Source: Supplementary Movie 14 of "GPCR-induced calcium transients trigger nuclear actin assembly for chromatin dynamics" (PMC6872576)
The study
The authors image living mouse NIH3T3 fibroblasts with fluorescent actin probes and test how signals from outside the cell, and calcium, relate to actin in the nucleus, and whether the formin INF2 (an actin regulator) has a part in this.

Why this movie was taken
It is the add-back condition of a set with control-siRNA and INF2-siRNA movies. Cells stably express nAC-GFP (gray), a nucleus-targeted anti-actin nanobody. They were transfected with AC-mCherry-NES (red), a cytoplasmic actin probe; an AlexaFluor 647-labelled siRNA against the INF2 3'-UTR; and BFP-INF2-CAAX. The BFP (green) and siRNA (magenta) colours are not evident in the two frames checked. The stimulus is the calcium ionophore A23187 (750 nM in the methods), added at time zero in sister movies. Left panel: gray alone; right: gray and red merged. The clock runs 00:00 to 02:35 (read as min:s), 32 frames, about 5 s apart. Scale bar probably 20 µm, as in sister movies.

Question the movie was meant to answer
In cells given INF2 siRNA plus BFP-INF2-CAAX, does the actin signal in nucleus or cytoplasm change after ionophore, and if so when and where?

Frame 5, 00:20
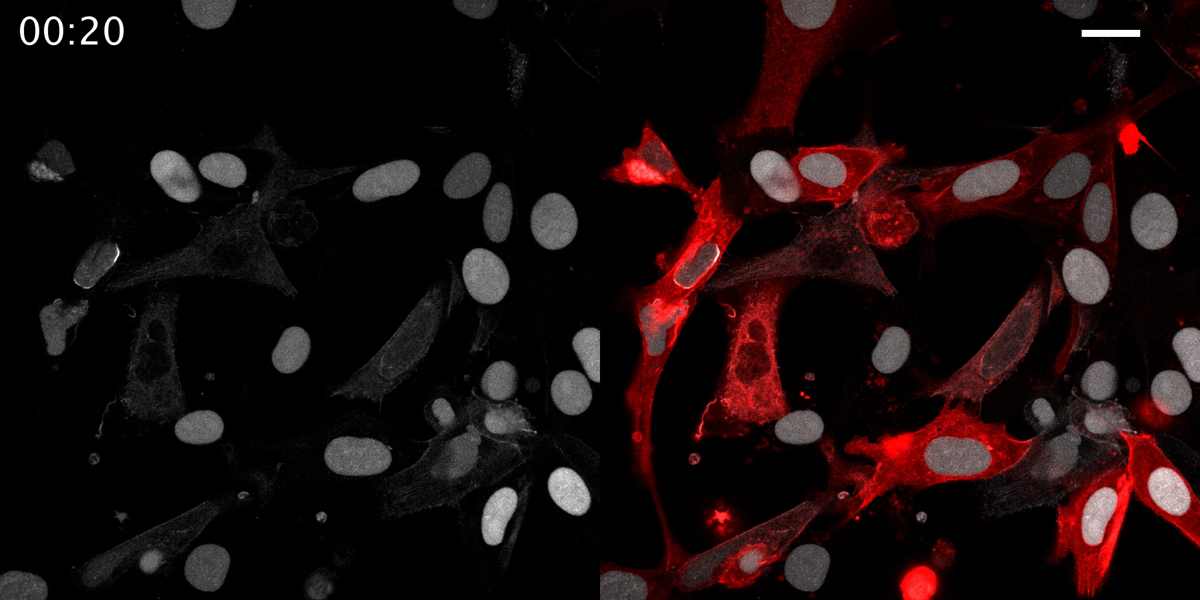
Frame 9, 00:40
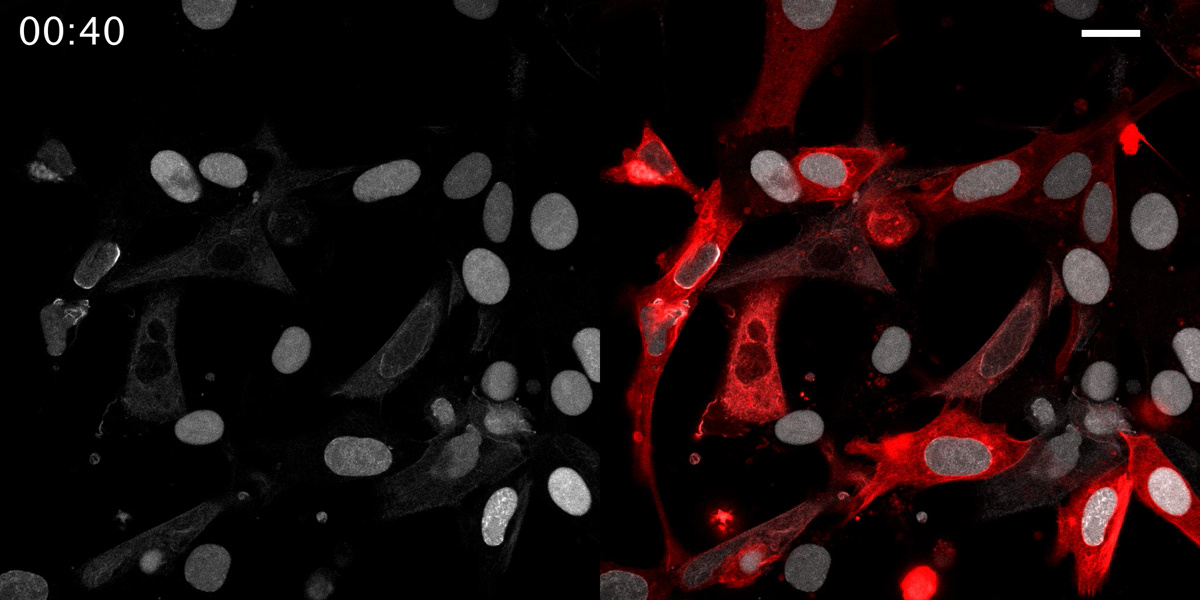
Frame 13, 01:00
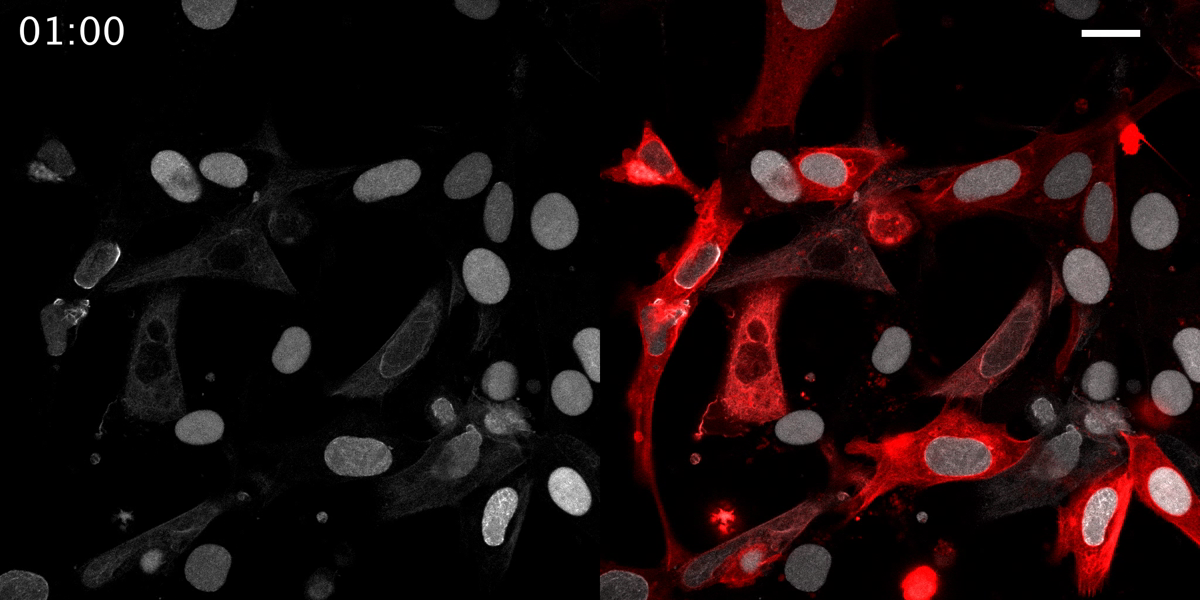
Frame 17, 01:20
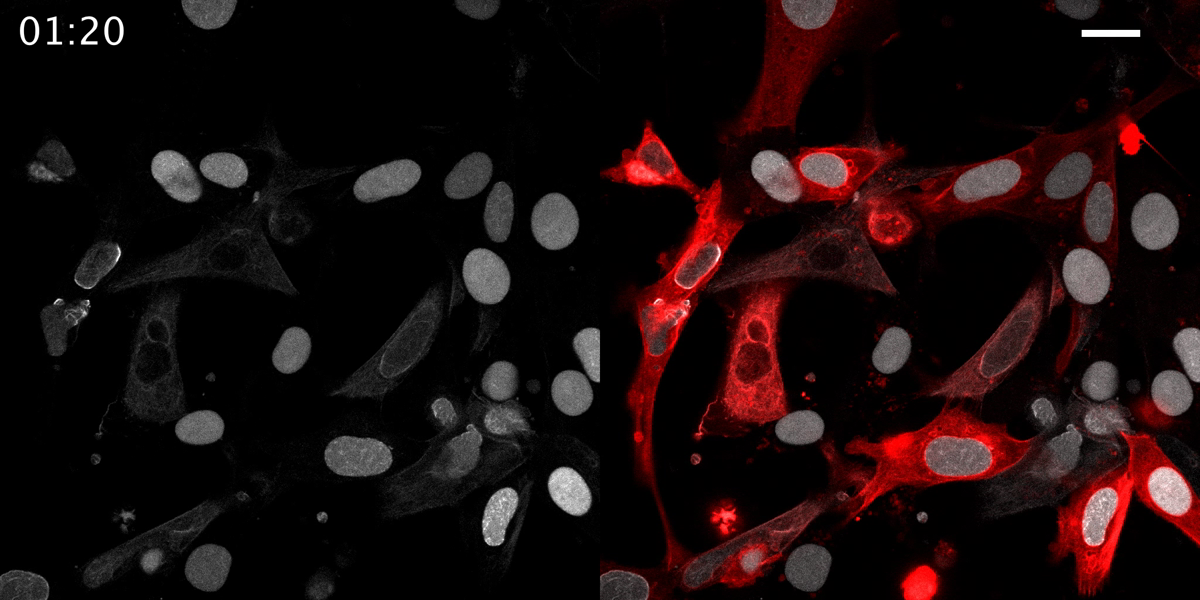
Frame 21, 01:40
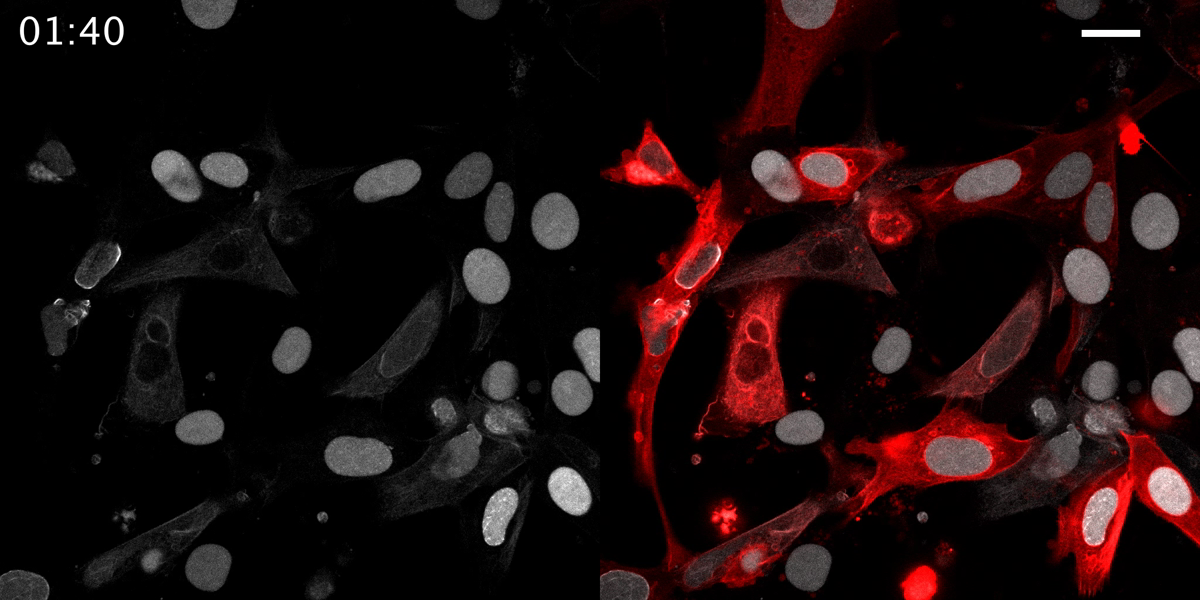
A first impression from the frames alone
A selective actin coat keeps growing around the smaller compartment while nuclear filaments elsewhere disassemble. Seen: two dark compartments become visible at 00:15 to 00:20. A short bright segment lies near their junction early on. A ring then closes around the smaller compartment and thickens almost continuously to 02:35, in both AC-mCherry-NES and nAC-GFP, while the rim of the larger compartment stays weak and the surrounding mesh is steady or slightly weaker. The notes measured a gain of over 40% in nAC-GFP between 01:00 and 02:35. Established: calcium-triggered INF2 actin bursts are usually transient, and actin can coat phagosomes, entotic vacuoles or damaged membranes. Inference: the membrane around the smaller compartment has its own slow, sustained assembly. It could be a vacuole, an engulfed body, or a small nucleus or lobe with a distinct envelope.

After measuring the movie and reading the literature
Actin shell keeps growing around one small compartment
In one fibroblast, after a calcium shock, an actin probe keeps building up around the smaller of two dark bodies while the larger one, about the size of a nucleus, gains almost none; what the small body is remains unknown.

First, the limits. This is one cell in one of six movies. The tests that would name the structure (DNA, lamin and membrane markers, z-stacks, an untreated time course) cannot be run on these files. One test that could be run came out against part of the claim: once the gray signal mixed into the red panel is subtracted, the red ring's excess over its surroundings rises early (46 to 68 units) and then levels off from about 01:00, and later values are spoiled by clipping (47% of ring pixels at the end). So continued growth is secure only for nAC-GFP.

What is seen is this. Two neighbouring dark bodies, about 15 and 9 µm wide, become visible at 00:15-00:20, at the time of an early focus or contraction step. Around the smaller, a short segment becomes a closed ring. Its GFP signal goes from 39 at 01:00 to 64 at 02:35, while the excess at the larger body's rim stays near 15. Nearby mesh is not steady: it rises 18% with one mask and 45% with another, so the ring's advantage over mesh is smaller by the second measure (2.5 to 2.9 fold). Bleaching and lateral drift do not account for the ring. Slow tilt or focus change may contribute, since the small outline grows 8% and its interior brightens, but neighbouring nuclear sections hardly change.

The first reader's contrast with disassembly elsewhere is half right. Two nuclei peak at 65 s and recover, but two others still have high or rising rims at the end, as does one of 21 nuclei in control-siRNA movie 12.

The likeliest explanation, about 50% and inferred, is the known calcium-triggered perinuclear rim on a small nucleus, lobe or micronucleus. A coated vacuole or engulfed body is the main rival, about 30%: nAC-GFP lies outside both bodies here, so neither probe identifies a nucleus. INF2's part is untested in this cell. The scan finds no strong rims in INF2 siRNA or knockout nuclei (0 of 28, 0 of 21), but also none in this add-back movie (0 of 17), and only 1 of 19 in control CRISPR.

The paper text, Figs 1 and 3 and Supplementary Fig. 2C do not report the ring. Transient and stable perinuclear rims are already in print (PMC5140269, PMC12868199). What is left as new is a difference between two compartments in one cytoplasm, and that rests on one cell.

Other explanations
1. Vacuole, macropinosome or engulfed body with an actin coat, about 30%. For: small smooth outline, selective coat, a nucleus is already present; a dim cell in movie 12 has a lasting small ring of unknown nature. Against: onset with the calcium response; similar probe exclusion to the large body.
2. Focus or envelope tilt alone, about 15-20%. For: rising interior floor, gray crescent inside the ring, outline +8%, rising nearby mesh. Against: flat excess at the large rim in the same plane; neighbours' sections almost constant; a section moving to the cap of a round body should shrink.
3. Late redistribution of nAC-GFP rather than new filaments, open, about 25%, can combine with the above. For: red plateau from about 01:00 while GFP rises. Against: much of the divergence falls where red is clipped.
4. BFP-INF2 bleed into GFP, under 5%: BFP faint here and a red ring exists after subtraction.
5. Bleaching, lateral drift or splicing: not supported.

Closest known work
Nearest opened: PMC12868199 (passages): perinuclear rims are transient (1-5 min) in some cells and stable in others, A23187/ionomycin trigger them, cause of long-lasting rims unknown. Same: trigger, site, and a lasting rim; 2:35 is inside the normal range. Left as new: only the difference between two compartments in one cytoplasm.
PMC5140269 (opened, passages): ionomycin perinuclear rings within 60 s, reversed in the next 60 s; INF2 at the ER. Differs: reversal, no paired compartments in the passages read.
PMC11549082 (opened, passages): INF2 at the nuclear membrane rises within 60 s of ionophore. No selective ring in the passages read.
PMC9377710 (opened, passages): bilobed Xenopus-extract nuclei with lobes of different membrane composition, DNA mostly in one lobe, F-actin at the inner envelope. Similar: unequal lobes with actin. Differs: extract, assembled over 90 min, no calcium trigger in the passages read.
Abstract only: PMC12871907 and PMC11335204 (INF2 variants; multi-micronucleation in the latter), PMC12583611 (rupture-triggered nuclear actin by DIAPH1/3).

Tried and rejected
First crop missed the ring. Nuclear-rim scan counts cannot score the dim target cell or irregular nuclei, which were measured with hand-set boxes. Red/gray separation run to test 'both probes': came out against late red growth, limited by clipping. Fixed-mask repeat gave smaller selectivity over mesh than the traced ring. Ring sought in Supplementary Fig. 2C BFP: not resolved. Movie 17 viewed: no comparable ring by eye. Searches for calcium-triggered actin on micronuclei or lobes found no match; this is not proof of absence.

